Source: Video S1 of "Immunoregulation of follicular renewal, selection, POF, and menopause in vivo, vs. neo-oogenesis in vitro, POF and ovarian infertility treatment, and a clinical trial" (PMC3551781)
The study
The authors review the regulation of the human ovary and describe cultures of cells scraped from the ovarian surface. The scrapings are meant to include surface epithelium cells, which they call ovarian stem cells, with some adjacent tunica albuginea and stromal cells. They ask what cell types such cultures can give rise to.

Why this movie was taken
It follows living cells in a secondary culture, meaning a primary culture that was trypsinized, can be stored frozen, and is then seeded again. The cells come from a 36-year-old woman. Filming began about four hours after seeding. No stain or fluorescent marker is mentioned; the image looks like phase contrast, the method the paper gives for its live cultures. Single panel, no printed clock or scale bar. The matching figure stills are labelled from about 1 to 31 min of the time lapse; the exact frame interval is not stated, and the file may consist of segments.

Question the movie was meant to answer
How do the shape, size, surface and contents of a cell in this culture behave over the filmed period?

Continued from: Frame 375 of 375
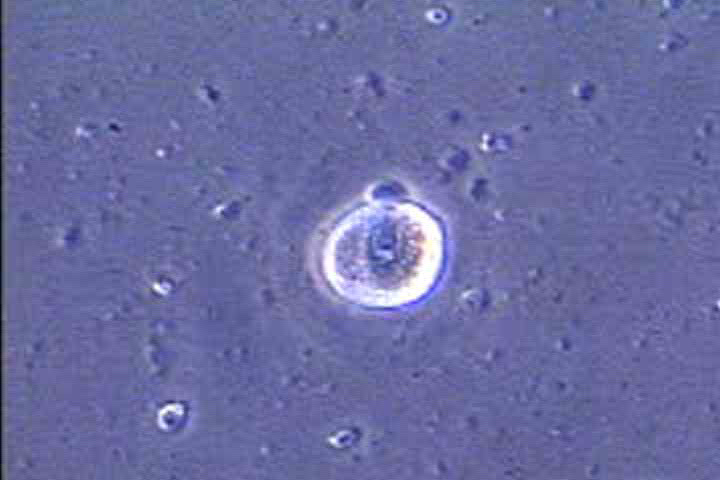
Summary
A trypsinized cell must re-form adhesions while its actomyosin cortex, membrane and internal pressure shape its surface. Times are frame numbers: the interval is unstated, though the related stills span about 1–31 min. Six cuts divide the file into seven segments. In frames 1–50 the tall, round cell held a fringed skirt and withdrew a small bulge. One long lobe then swung about a neck that itself slid around the body (51–75). Smooth, largely granule-free lobes next ringed the body (76–125), one advancing around it as the opposite flank shrank. In 126–175 a bud swelled beside a seamed lobe. By 176 one lobe wrapped the cell, and its tip travelled about 135 degrees around the body until 275 while the contents stayed in place and the opposite margin lost much of its width. Pressure probably lifted membrane from weakened cortex at the front while contraction behind supplied cytoplasm, as in circus movements of dissociated embryonic cells; a lateral actin wave is not excluded. From 276 a wider, round cell with one small bulge was nearly still inside a thin skirt, and from 326 a fainter margin lay about 30% farther out, probably a flatter lamella. Cuts leave single-cell continuity unproven.

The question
The movie answers this partly. Shape and surface are clear: the cell makes, moves and loses large protrusions around a persistently round body (51–275), then becomes quiet (276–375). Size is less clear. The body is nearly constant within most segments but steps at the cuts: it is about 16% narrower in 126–175 than in 1–50, and wide again from 276. If it is one cell with a spherical body, about 40% of the body's volume would have moved into the lobes and back. In zebrafish germ cells, blebs do fill by redistribution at constant cell volume (PMC6391022), but projected area is not volume, and 276 may show another cell. Contents stay granular and mostly in the body, without rotating with the lobe (176–275); late changes could be focus. No lysis or division is seen, and any spreading at the end is a thin sheet around a body that has not flattened. Cell type and stemness are not answered.

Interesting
1. The lobes of 76–125, the bud of 126–175 and the tip of 176–275 all ran the same way round, whereas the single lobe of 51–75 swung the opposite way. The cortex may hold a front–rear asymmetry for long periods yet be able to reverse, if this is one cell. I am confident of the motion, moderately of circumferential blebbing. Imaging membrane and F-actin together, with blebbistatin or Arp2/3 inhibition, would separate pressure from actin pushing.

2. Seams divided the lobes in 126–175 but were gone by 176. They could be old cortex that is later dismantled, letting lobes merge. Confidence is low to moderate, because the merger fell within a cut. Live F-actin and myosin imaging without cuts would test this.

3. Vigorous motility gave way to quiet with a persistent bulge and a probable wide, thin margin (276–375). In freshly plated human embryonic stem cells, cells attach and spread when dynamic blebbing stops (PMC6414319), so quiet here may mean adhesion. Cortical stabilization, declining health or simply a different cell remain possible. Confidence is low to moderate. Continuous tracking with a viability dye and adhesion imaging, followed by lineage markers on the same cell, would distinguish these.

